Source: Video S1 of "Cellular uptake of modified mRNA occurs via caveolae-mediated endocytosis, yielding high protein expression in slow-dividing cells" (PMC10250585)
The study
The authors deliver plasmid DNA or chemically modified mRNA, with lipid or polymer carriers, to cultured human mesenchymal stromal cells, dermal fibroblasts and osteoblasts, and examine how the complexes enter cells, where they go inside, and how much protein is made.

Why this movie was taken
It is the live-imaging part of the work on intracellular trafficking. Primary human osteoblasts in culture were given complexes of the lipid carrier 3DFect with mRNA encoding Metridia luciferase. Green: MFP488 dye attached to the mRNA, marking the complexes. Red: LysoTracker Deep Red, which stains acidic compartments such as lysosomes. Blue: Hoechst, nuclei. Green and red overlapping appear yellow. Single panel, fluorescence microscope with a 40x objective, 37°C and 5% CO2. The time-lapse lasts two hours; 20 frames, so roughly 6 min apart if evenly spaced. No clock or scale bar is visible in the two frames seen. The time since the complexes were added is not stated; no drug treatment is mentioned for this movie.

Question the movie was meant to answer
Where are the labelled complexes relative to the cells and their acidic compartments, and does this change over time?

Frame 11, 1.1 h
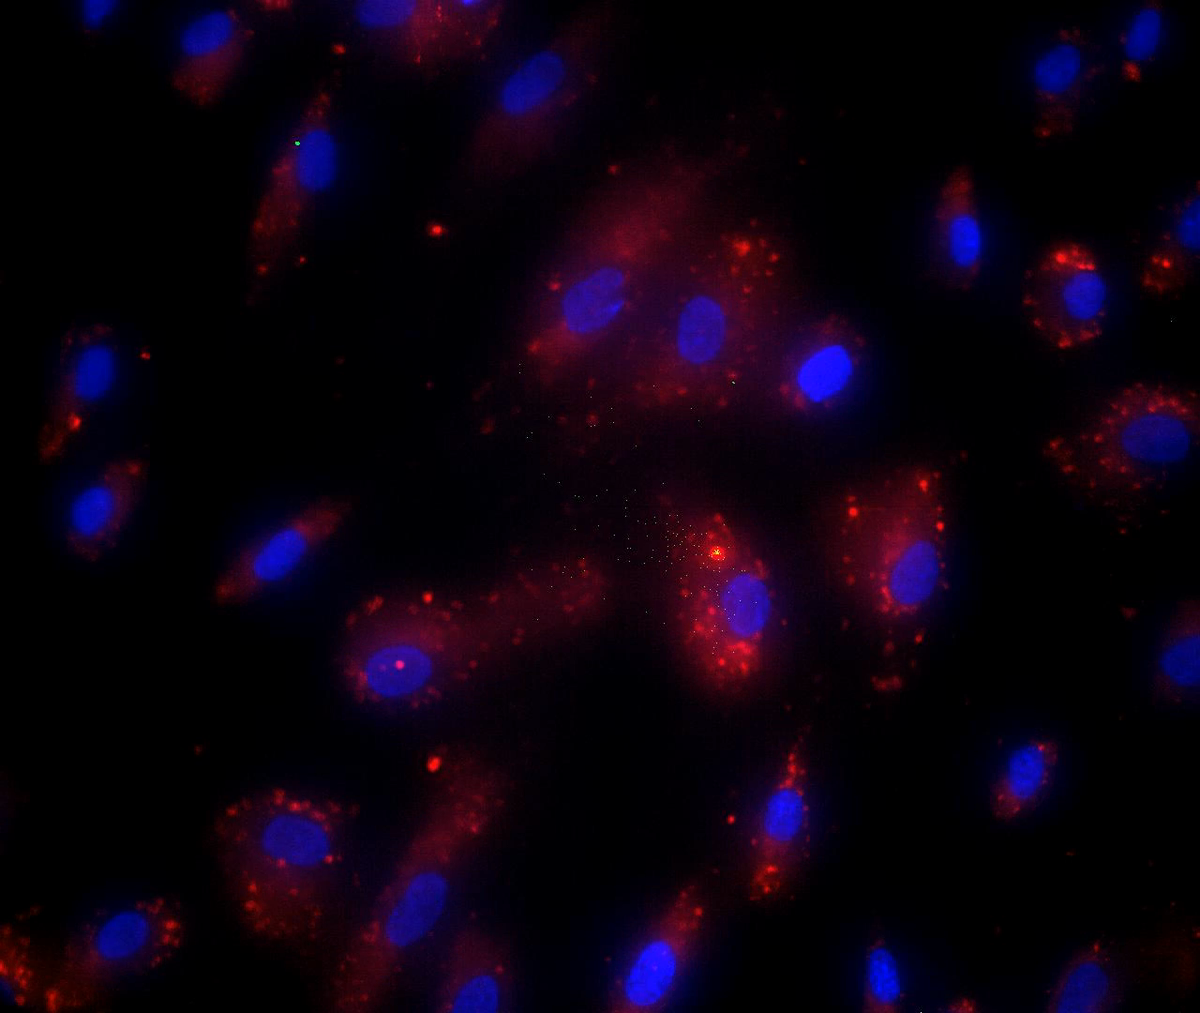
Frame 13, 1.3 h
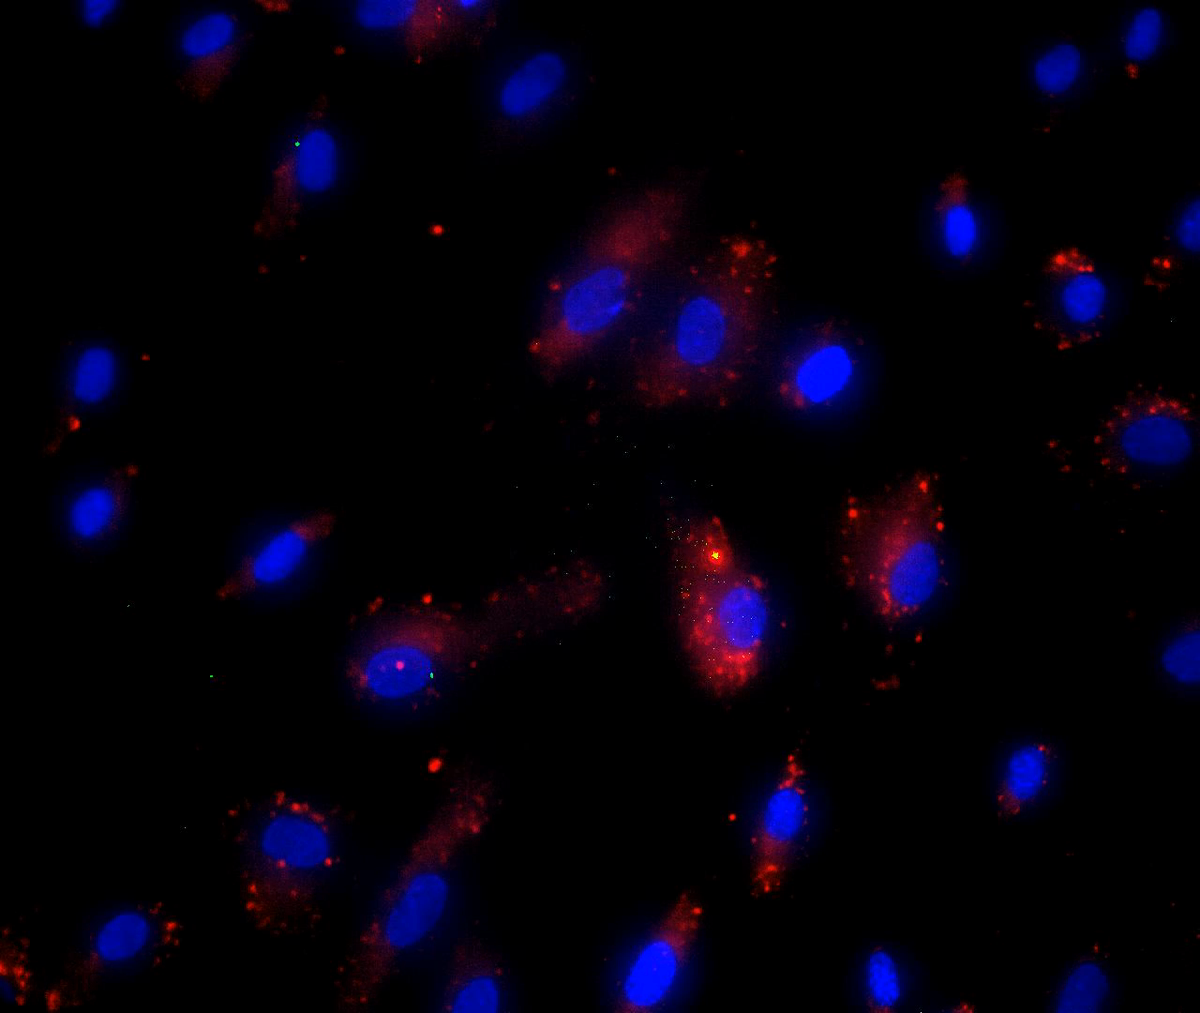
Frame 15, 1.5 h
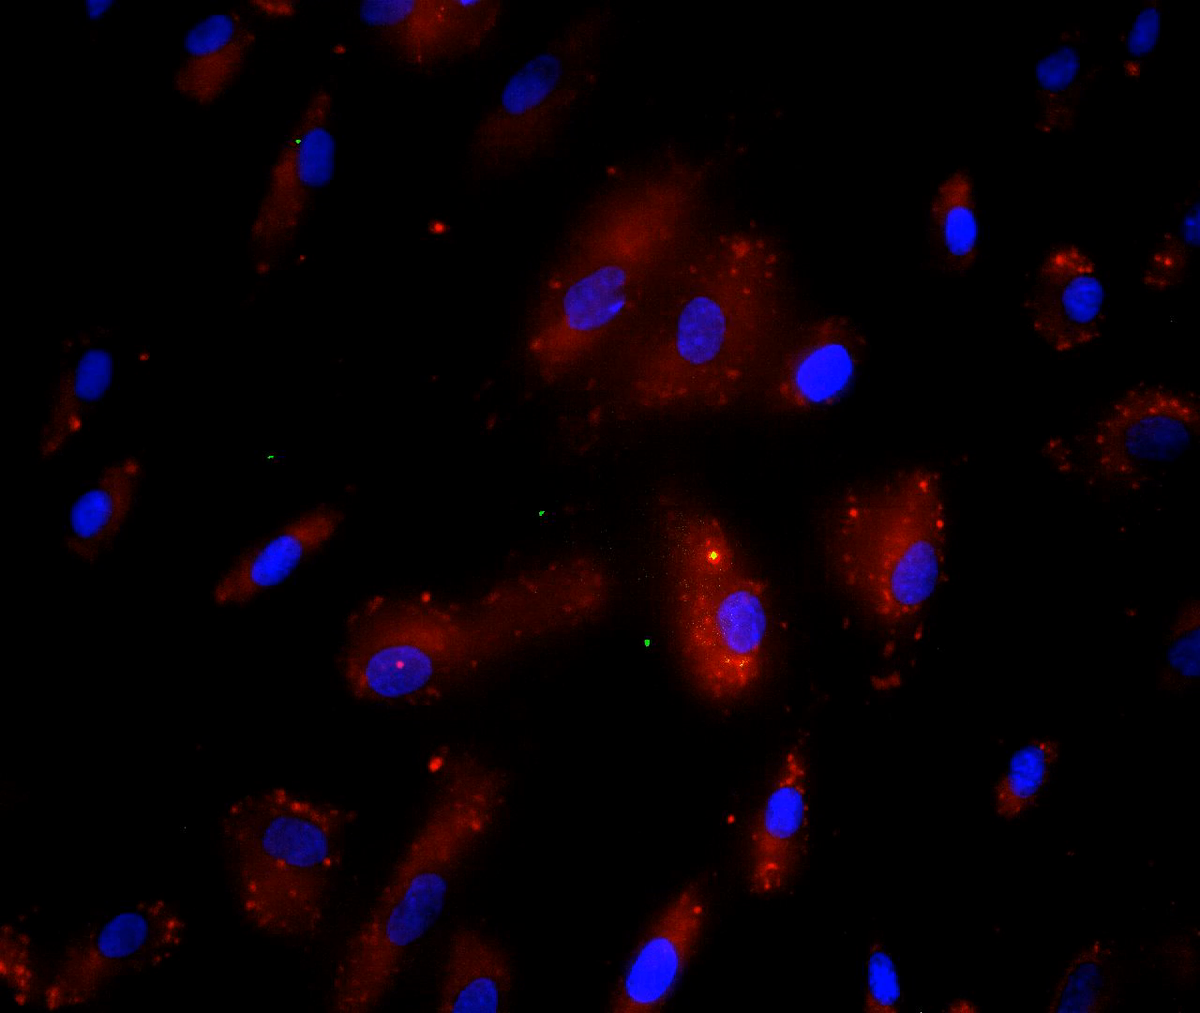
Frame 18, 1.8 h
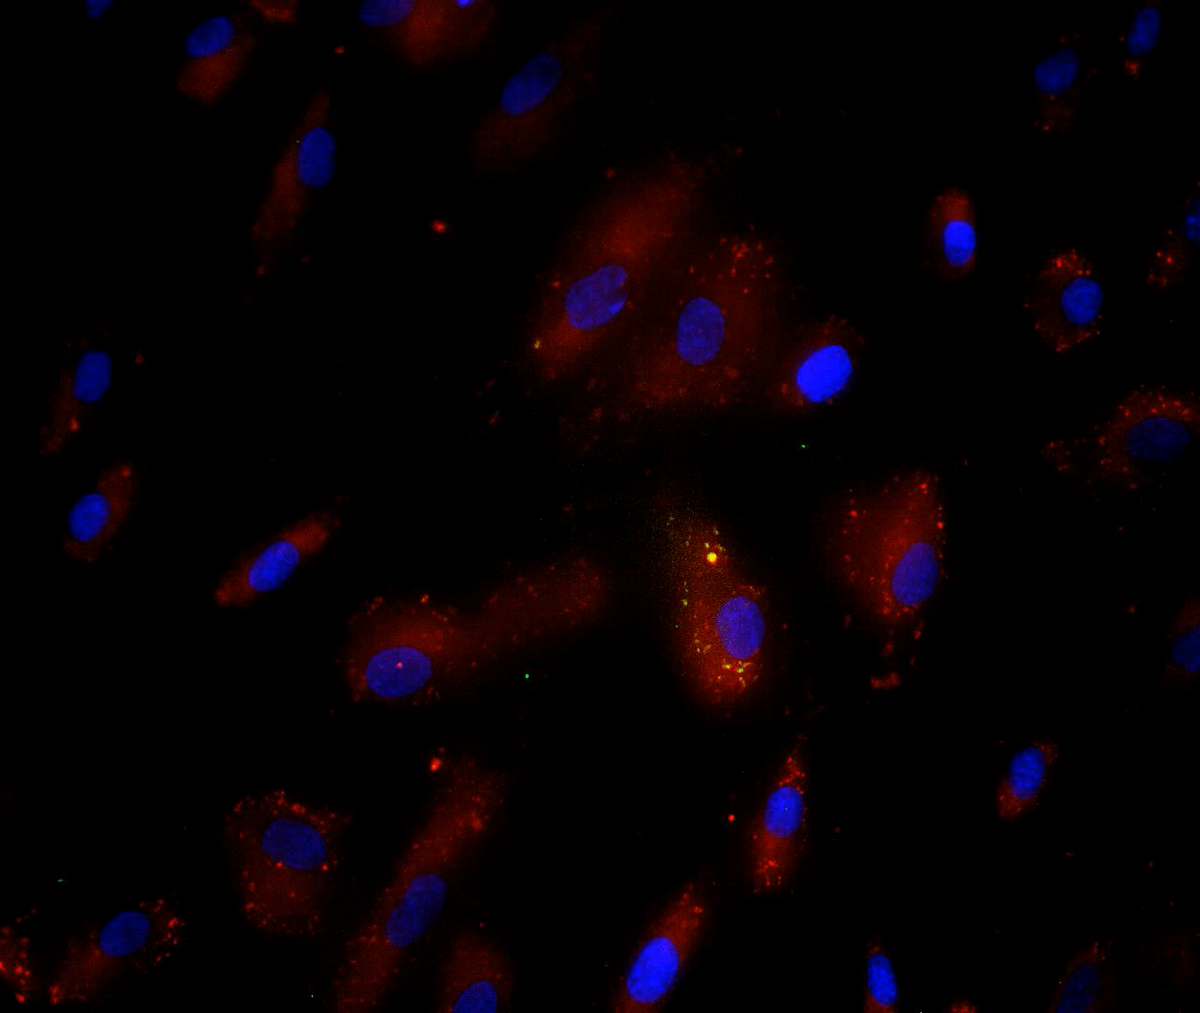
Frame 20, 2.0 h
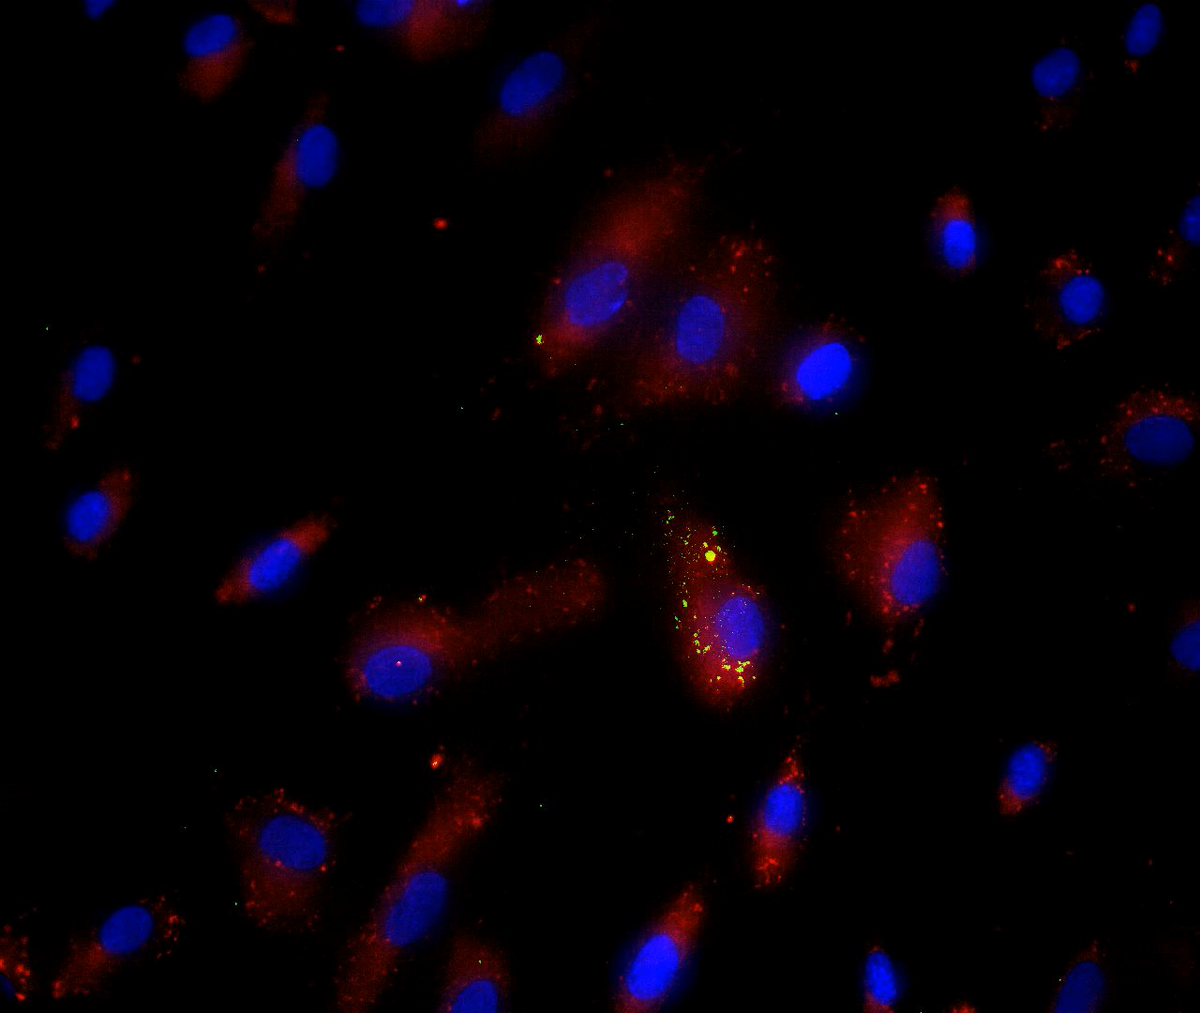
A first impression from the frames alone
MFP488 signal in acidic compartments builds up almost exclusively in the cell that was most acidic at the start. Frames: early MFP488 complexes were scattered over cells and gaps and rarely matched LysoTracker. From 0.9 h one large acidic body, and by 1.7-2.0 h many vesicles, become double-positive in this cell. Neighbours at similar distance, including the acidic cell to its right, stay almost free of it, although complexes lay over and near them early. Established: endocytosed lipid complexes can end in lysosomes, and lipofuscin-like lysosomal material can be autofluorescent. Inference: endolysosomal capacity may set which cells capture or retain cargo, giving strong cell-to-cell inequality in mRNA delivery. The cell lies near the field centre, where illumination may be strongest, so autofluorescence or uneven detection could contribute.

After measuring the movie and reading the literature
Green mRNA-tag signal fills one cell's acidic vesicles
In a two-hour movie of bone-forming cells given dye-tagged mRNA, most late green signal in acidic vesicles appears in 1 of 30 cells, the one with the strongest acid stain at the start, but without controls the movie cannot show that the green is delivered mRNA or that acidity decides which cell captures it.

What cannot be tested comes first: there is no movie without labelled mRNA, no spectral check, no fixed display scale and no second movie. So the pattern below is seen, and its cause is not.

Primary human osteoblasts were given dye-tagged mRNA in lipid complexes. Late in the movie the green tag colour appears in acidic vesicles mostly in one of 30 cells, the cell with nearly twice the starting LysoTracker of the next (171 against 92). Its share of green spot signal goes from 8-15% in frames 1-7 to 81-89% in frames 16-20. In frame 20, 38 of 53 of its vesicles are green, against 9 of 296 vesicles of matched red contrast in all other cells. A large acidic body, red from the start, is near black in green until frame 9 and brightens over about 20 minutes; smaller vesicles follow. One body in the upper-left cell also turns yellow, so 'exclusively' is too strong.

Focus shifts near frame 8 and removes most scattered complexes, and green display scaling varies. Neither makes the pattern: the body was sharp in red and dark in green early, frames with similar grain differ greatly, and vesicles at equal distance from the centre in other cells stay negative.

Uptake of complexes, perhaps by the phagocytosis the authors suggest, is the best reading at about 50%. No complex was followed into a vesicle, and those on the cell early are lost at the focus change. The main rival, about 35%, is green made by light in heavily stained or waste-filled lysosomes. The cell's LysoTracker spot contrast relative to its neighbour falls from about 1.6 to 0.9-1.0 as green rises, which fits that rival, or loss of acidity, or rounding of the cell. Yet green vesicles lose no red compared with dark ones in the same cell from frame 13 on. LysoTracker Red is listed as converting to green, and lysosomal autofluorescence can pass for cargo.

That starting acidity decides capture is not supported beyond one cell: among the next 11 reddest, rho is 0.12, p 0.73.

The paper reports lysosomal accumulation in this movie and complex-filled giant endosomes in osteoblasts, but not its concentration in one cell; Figures 3, 4, S5-S7, S9 and S10 do not plot it. Uneven internalisation between cells is established. What is left is a caution: the trafficking shown in this movie rests mainly on one cell.

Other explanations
1. Light-driven green product in heavily stained or lipofuscin-rich lysosomes (LysoTracker photoconversion, photo-oxidised material), about 35%.
For: the rise is gradual and in vesicles already present, starting in the brightest body; in f20, 50 green vesicles were redder than 47 dark ones over f13-20 (134 against 80 at f20), and green tracks red contrast within the cell (rho 0.66-0.75 in f17-20); relative LysoTracker contrast of the cell falls 1.6 to about 0.95 from frame 9, when green starts; the cell rounds and its nucleus moves about 39 px against a few px to 16 px in three others; LysoTracker Red is listed as converting to green (PMC9618187).
Against: vesicles of equal red contrast, at equal distance from the centre, in other cells do not turn green; vesicles that become green do not lose red relative to dark ones in the same cell between f13 and f20 (119 to 134 against 79 to 80); the body's red falls little (254 to 235, clipped). Conversion of LysoTracker Deep Red was not found in my searches.

2. Static autofluorescence or bleed revealed by display gain, about 5%. For: gain varies. Against: the body was in focus and near black in green in f2-5; matched vesicles elsewhere stay negative.

3. Focus change alone, about 5%. For: sharpness drops at frame 8. Against: the body is visible in red throughout and green rises long afterwards.

4. Chance position: an aggregate above the cell (green haze over it and to the upper left from frame 10) was swallowed, so location decided, about 5% as a separate cause. Evidence is only the haze.

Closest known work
Nearest opened: PMC10250585 (source): same movie; reports lysosomal accumulation and giant endosomes in osteoblasts. Left as new: only the description that 1 of 30 cells holds most of the late signal.

PMC9131125 (opened, passages): strong cell-to-cell variability in internalisation is general; antibody in B cells by flow cytometry, no lysosome link.

PMC9618187 (opened, passages): lists between-cell variability in nanoparticle arrival in lysosomes (15 min to several hours) and LysoTracker Red photoconversion to green as pitfalls; macrophages.

PMC10002639 (opened, passages): lysosomal lipofuscin-like autofluorescence from green to far-red can pass for engulfed material; fixed brain tissue.

PMC6376004 (opened, passages): autofluorescence marks senescent, larger human stromal cells; no uptake measured in the passages read.

PMC4510924 (listing only, not opened): blue light damages lysosomes of lipofuscin-loaded retinal cells.

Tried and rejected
Whole-field correlation of starting LysoTracker with late green (rho 0.51, or 0.46 without cell 19) rejected as evidence: most late values are near threshold, the relation vanishes among the 11 next-reddest cells (0.12) and weakens given early green (0.21).

Red-to-green bleed: measured and subtracted. Central illumination: distance-matched vesicles elsewhere are negative, though the true illumination centre is unknown. Hot pixels: in frames 2-7 some 10-31% of green peaks repeat at the same camera position in the next frame, decaying with time; single-pixel speckle treated as noise.

Photoconversion test: mixed. Cell-wide relative LysoTracker contrast falls as green rises (for), but green vesicles do not lose red against dark ones in the same cell (against).

Absolute green growth is not claimed, since scaling varies. Tracing complexes from the surface into vesicles failed at the focus change.

